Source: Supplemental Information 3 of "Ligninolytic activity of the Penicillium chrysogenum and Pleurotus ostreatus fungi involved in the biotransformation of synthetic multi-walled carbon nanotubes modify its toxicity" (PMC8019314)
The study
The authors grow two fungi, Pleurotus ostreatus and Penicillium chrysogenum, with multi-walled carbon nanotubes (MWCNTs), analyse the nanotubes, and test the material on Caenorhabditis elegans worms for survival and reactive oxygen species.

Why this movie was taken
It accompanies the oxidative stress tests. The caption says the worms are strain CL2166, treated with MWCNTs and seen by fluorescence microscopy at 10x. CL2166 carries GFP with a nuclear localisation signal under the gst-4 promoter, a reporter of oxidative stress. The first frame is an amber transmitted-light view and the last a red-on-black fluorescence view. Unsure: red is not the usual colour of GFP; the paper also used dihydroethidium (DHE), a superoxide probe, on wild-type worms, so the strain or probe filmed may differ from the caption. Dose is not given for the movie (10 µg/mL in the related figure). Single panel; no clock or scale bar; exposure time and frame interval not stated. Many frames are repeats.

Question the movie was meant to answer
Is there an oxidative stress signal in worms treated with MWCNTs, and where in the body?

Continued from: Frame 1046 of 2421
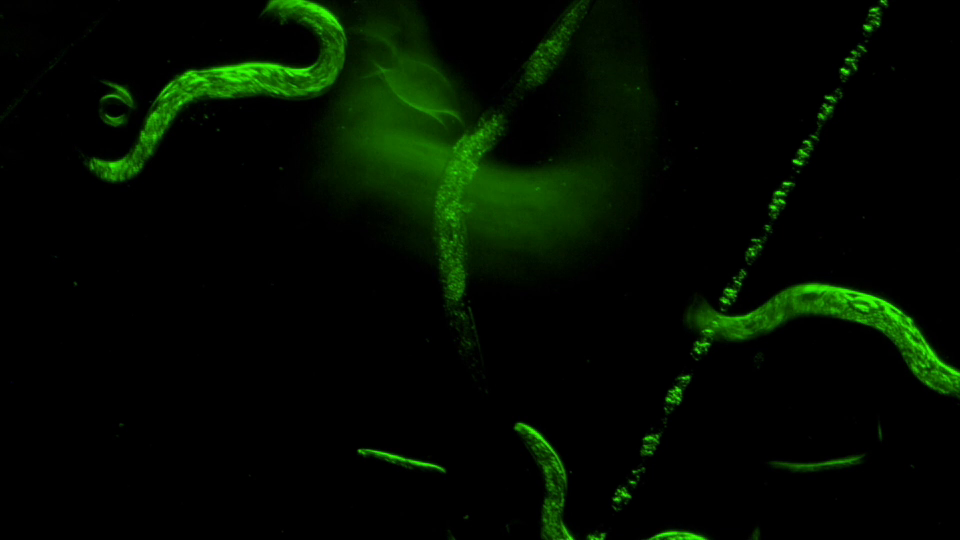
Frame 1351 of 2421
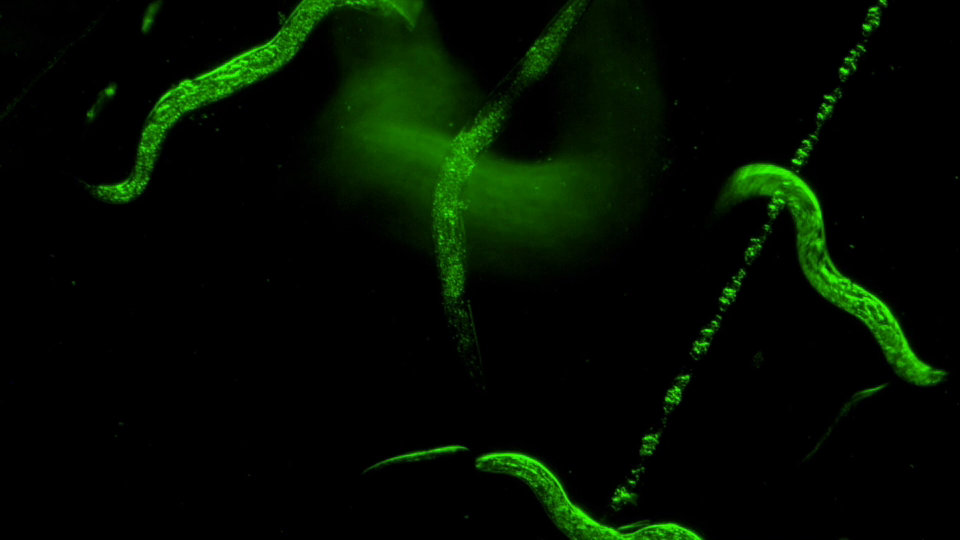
The right adult is finally turning its body waves into forward travel. Its head swings to alternate sides about twice, and each arch formed behind it slides back along the trunk. The body threads further across the segmented row until the tail end, out of view before, is drawn in. This fits coordinated, alternating body-wall muscle contraction with enough drag to push against. It also shows that the earlier poor progress was temporary, not a lasting motor defect.

The left adult holds its front hook for most of the interval, then quickly opens it and straightens its trunk while its tail gains no ground. The looped adult slowly straightens out of its bend with its blunt, probably head end leading. The lower larva folds, coils and opens again; the one beside the left adult repeatedly coils and uncoils.

The central adult stays still. The signal neither rises nor becomes nuclear, and the row still shows it, so there is still no evidence of *gst-4* induction.

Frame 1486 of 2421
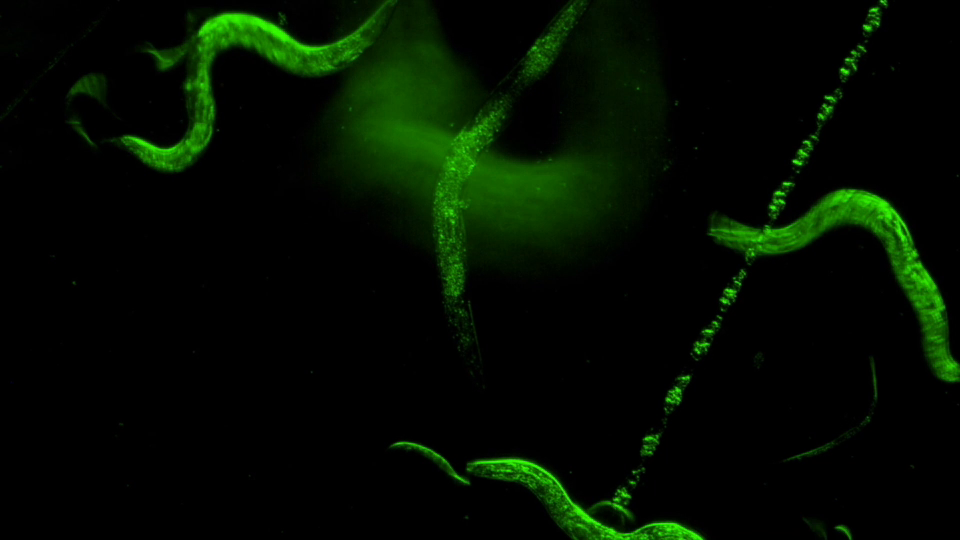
The right adult has lost its forward progress although it still sends body bends tailward. Its nose first reaches outward, curls down behind the segmented row and stays bent there, then swings out again late in the interval. As it does, a trough forms behind the head, and the former front arch moves back along the trunk. The body slips slightly toward its tail, so the muscle wave probably finds too little grip. This shows that the earlier advance was intermittent, as in normal stop-and-go behaviour.

The left adult's nearly straight trunk folds into a deep arch and trough, drawing its probable tail inward. One nearby larva uncoils and lies against this trunk, another opens near the tail, and the larva by the looped adult's rounded end keeps reversing its bend. The central adult stays still.

Fast-moving tissue looks streaked only because motion smears it. When the right adult slows, its sharp granules return without recognisable nuclear spots, so *gst-4* induction remains undetected.

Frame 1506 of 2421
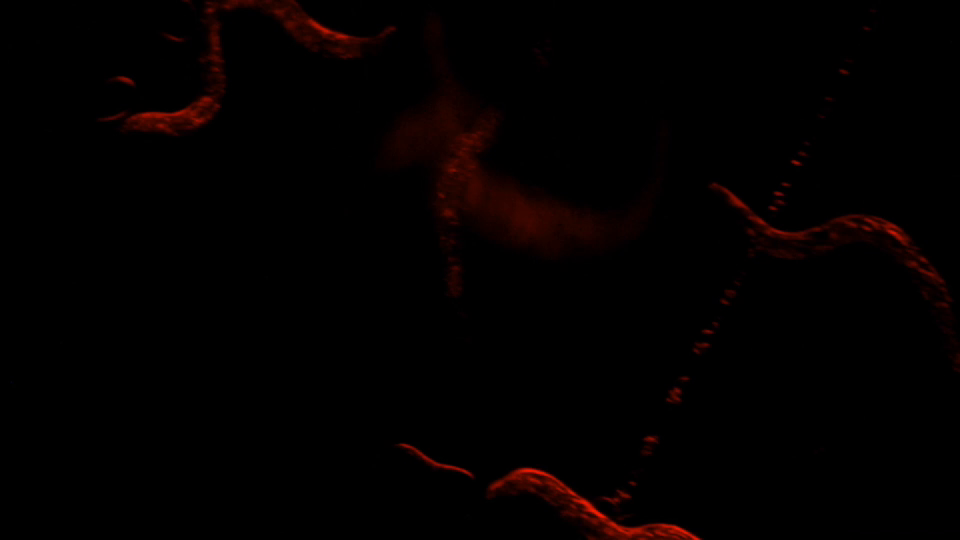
The living adults keep bending as detection moves to a longer-wavelength channel, but this is not yet a redox reading. In general, superoxide and other oxidants convert DHE to red-emitting products, which bind DNA and should brighten nuclei. Here the whole scene dims before the switch, then adults, larvae and the segmented row reappear together with granules and lit edges but no clear nuclei. Scattered or leaked light therefore remains likeliest. The row looks weaker relative to the adults than before, so some autofluorescence or probe signal in the worms is possible, although at this faint level dim structures may simply drop out of the display.

The right adult swings its nose outward and deepens the trough behind its head, continuing the bend begun earlier. The left adult lifts its main arch and brings its finely tapered end into view, supporting its identification as the tail. The looped adult draws back and dips its rounded end.

The blurred adult keeps its place and pose; only its brightest part differs, as expected when light reaches an out-of-focus body differently. The central adult stays still.

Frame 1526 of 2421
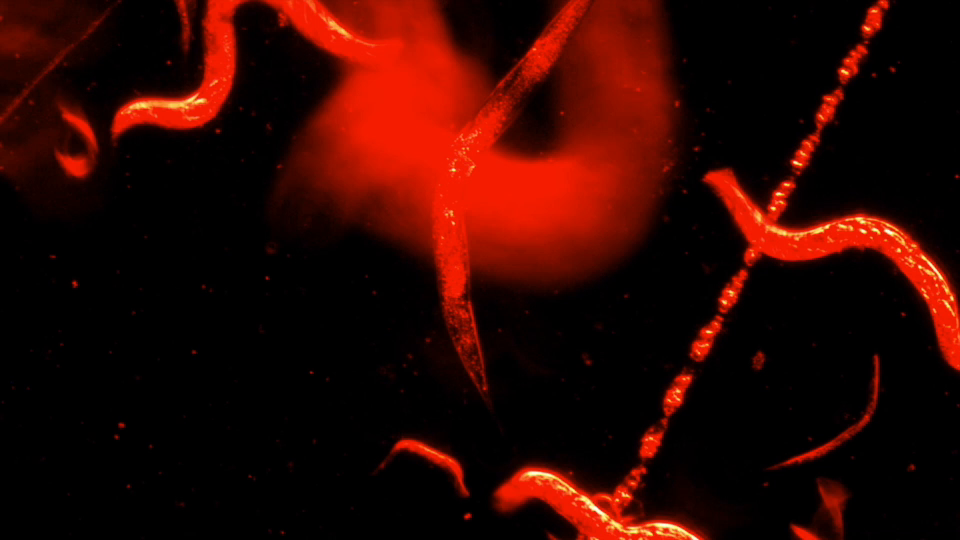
The worms' signal jumps far faster than *gst-4* expression or DHE oxidation would plausibly build up, so this is probably stronger illumination or exposure, not a burst of oxidants. Adults, larvae, specks and the segmented row all brighten together in two abrupt steps with a level hold between them; the motionless central adult becomes about ten times brighter at the first. The row could take up DHE if it is cellular, but uptake would not explain simultaneous jumps.

The central adult's brightest contents still end abruptly at the plug, with sparser granules in the tail and the cuticle visible as thin lines, supporting tissue breakdown. New bright points at its mid-body are probably existing granules, or possibly nanotube aggregates, crossing into display saturation. In general, oxidised DHE binds DNA, yet no clear nuclei appear in living or dead-looking worms; saturation could hide weak ones.

The larva beside the left adult quickly closes an open hook into a loop, and the lower larva arches and hooks one end. Both moving adults nearly hold their trunk bends. The blurred body shows a broad bend, consistent with an adult out of focus.

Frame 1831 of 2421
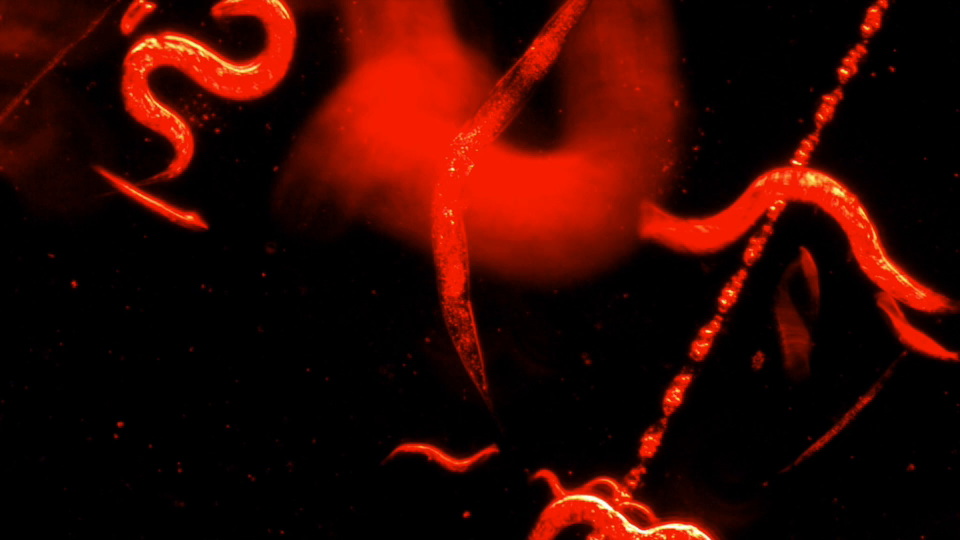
The right adult regains forward travel, so the earlier lost progress was only a phase. Its head bends to alternate sides about twice, each bend passes into the trunk, and the body threads across the segmented row until its tail enters view. This fits tailward waves of alternating body-wall muscle contraction, now with enough grip to push against.

The left adult probably reverses. Its finely tapered end leads past the larva, adding a new bend as the trunk feeds through the old trough and the opposite end withdraws. Reversals are normal, so this need not signal toxicity.

The larva beside it uncoils into a rod, the lower one alternates arches and S-bends, and a blurred, probably fast-moving worm swims up past the thin one. Slender loops beside the looped adult are probably larvae. The central adult stays still.

Overall signal holds steady and the row remains bright, supporting an illumination or exposure step rather than ongoing DHE oxidation. No clear nuclei appear, though saturation limits this reading.

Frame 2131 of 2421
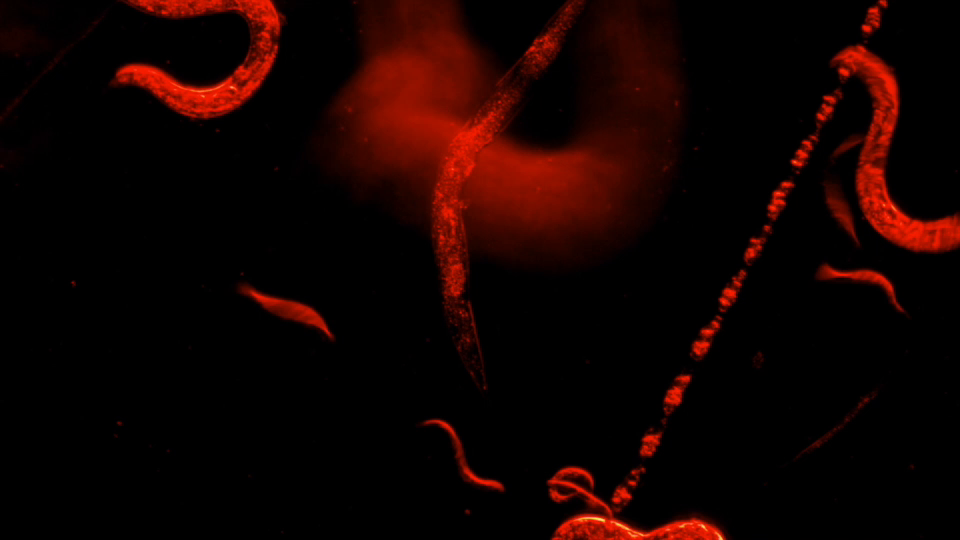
The right adult reverses. Its head hooks back across the segmented row and extends along it; later the bends run from tail to nose, the head is drawn back to the row, and the rear loops in and out of view. In *C. elegans*, AVA interneurons and A-class motor neurons drive such backward waves (PMC5780044). Backing up is normal escape and search behaviour, so this need not mean toxicity.

The left adult first carries on tail first, then curls its fine tail up into an open hook. Its blunt, probably head end meanwhile swings down beside the tail, past it and back out of view, so the end still visible at the close is the tail.

The rod-like larva beside it swims steadily away, alternating bends. A slender larva near the looped adult winds into a coil, and the central adult stays still.

Signal falls in living and dead-looking worms, specks and row together, roughly halving in several abrupt steps. Between steps the row holds level, so lower illumination or exposure explains the fall better than bleaching or falling oxidants. Only the out-of-focus adult also fades slowly, through bleaching or slow drift in depth. With saturation reduced, adults show granules but no clear nuclei, weakening the idea that saturation hid a strong nuclear signal.

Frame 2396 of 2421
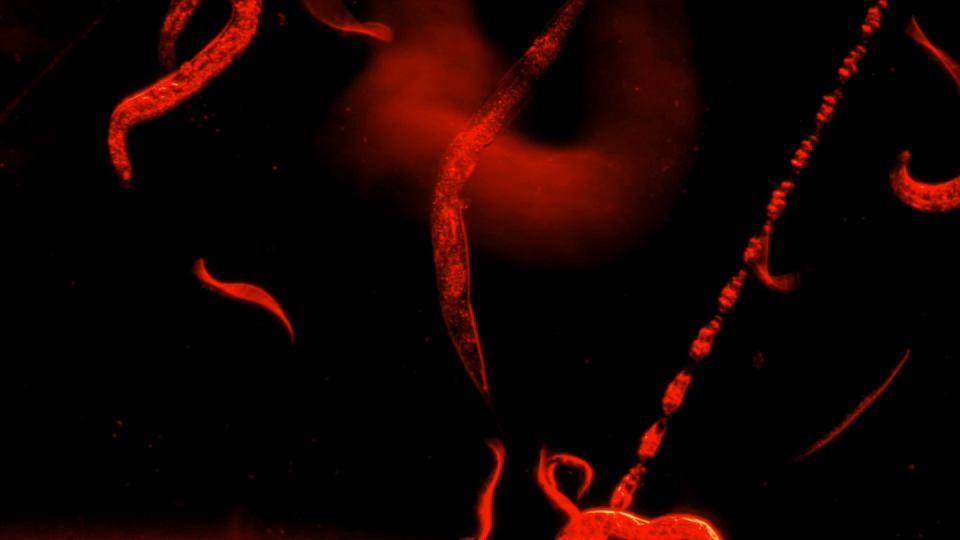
The right adult backs out after searching with its head. Its front end hooks back, then reaches across the segmented row; next, bends run from the rear up to the nose as it is pulled away until only a short hook remains at the edge. Partway through, a second thick end, probably this worm's tail, curls into view beneath it and is then withdrawn, as in a deep turn. In *C. elegans*, reversals often lead into turns, so this need not mean toxicity.

The left adult keeps backing: its tapered tail hooks inward and a new bend forms there, then the tail end straightens and moves on. Its blunt, probably head end returns and curls down across its own trunk, so the body is looped over itself. One larva nears and overlaps the row, another coils and reopens, and the one below the central adult moves toward the looped adult.

The central adult still makes no bends. Signal stays nearly level until fixed structures, including the row, sharpen at the very end as extra light enters from one edge, so this is lighting, not biology. No clear nuclei emerge. Motor function persists in many worms, but MWCNT-induced oxidative stress and its location remain undetermined here.

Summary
Many of these *C. elegans* keep working nerves and body-wall muscle. Adults and larvae bend repeatedly by alternating contraction on opposite sides, and whether a bend moves the worm depends on grip. The left adult travels forward between frames 91 and 391, stalls by 481, and later moves mainly tail first (1831–2396). The right adult sends waves tailward with little progress from 481, advances by 1351, slips back by 1486, advances again by 1831, then reverses with tail-to-nose waves by 2131 and again by 2396. Its head sometimes searches while its trunk holds still (761, 941). The looped adult uncoils (761–1046). Larvae coil, uncoil and swim. The central adult never bends; it is only carried, unbent, about a third of its width as a larva wriggles past (941–1006), and is probably dead. The out-of-focus adult behind it also keeps one pose.

The redox system was meant to report through nuclear *gst-4* GFP or oxidised DHE. Detection moves from transmitted light (1–86) to probable dark field (91–481), a short-wavelength channel (521–1006), a probable GFP channel (1046–1486) and a longer-wavelength channel (1506–2396). Signal changes abruptly at or within these phases, in worms and the segmented row alike, unlike gene induction, which takes an hour or more to show (PMC5868827).

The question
The movie does not answer the question. Worms show signal throughout the body, but it cannot be assigned to oxidative stress. In the probable GFP channel (1046, 1351, 1486) and the longer-wavelength channel (1506–2396) it is granular or along the edges, without recognisable nuclei. In the central adult and the row, the same granules shine in these channels as under dark field, so scattered or leaked light is likeliest. Autofluorescence, which in *C. elegans* spans the visible range (PMC8649898), or weak reporter signal could be hidden beneath it: the out-of-focus adult fades slowly within the fluorescence phases while the row does not, but it also drifts. The rise by 1526 and the fall by 2131 come in abrupt steps shared by living worms, the dead-looking adult and the row. This does not show that stress is absent: untreated worms, a known probe and fixed exposure are missing.

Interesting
1. Slender larvae live among the adults from frame 1. If they hatched after treatment, reproduction continued under exposure; if the culture was simply unsynchronised, they say nothing about it. I cannot choose. Synchronised adults, with eggs and hatched larvae counted at several doses, would test this.

2. The central adult keeps its cuticle and pharyngeal bulbs around uneven granular contents, a mid-body extrusion and a dense posterior plug (1, 91, 2396). Death is likely; ingested nanotubes in the plug are only possible. Touch tests would check death, Raman mapping or electron microscopy of sectioned guts could identify nanotubes, and untreated dead worms would control for ordinary decay.

3. The right adult's trunk waves sometimes nearly stop while its head keeps searching (761, 941), and strong waves can give little progress (481, 1486). I am confident of the motion, less so of the cause: normal foraging and poor grip are likelier than toxicity. Blinded tracking of treated and untreated worms, on agar and in liquid, with wave speed compared with travel, would separate these.

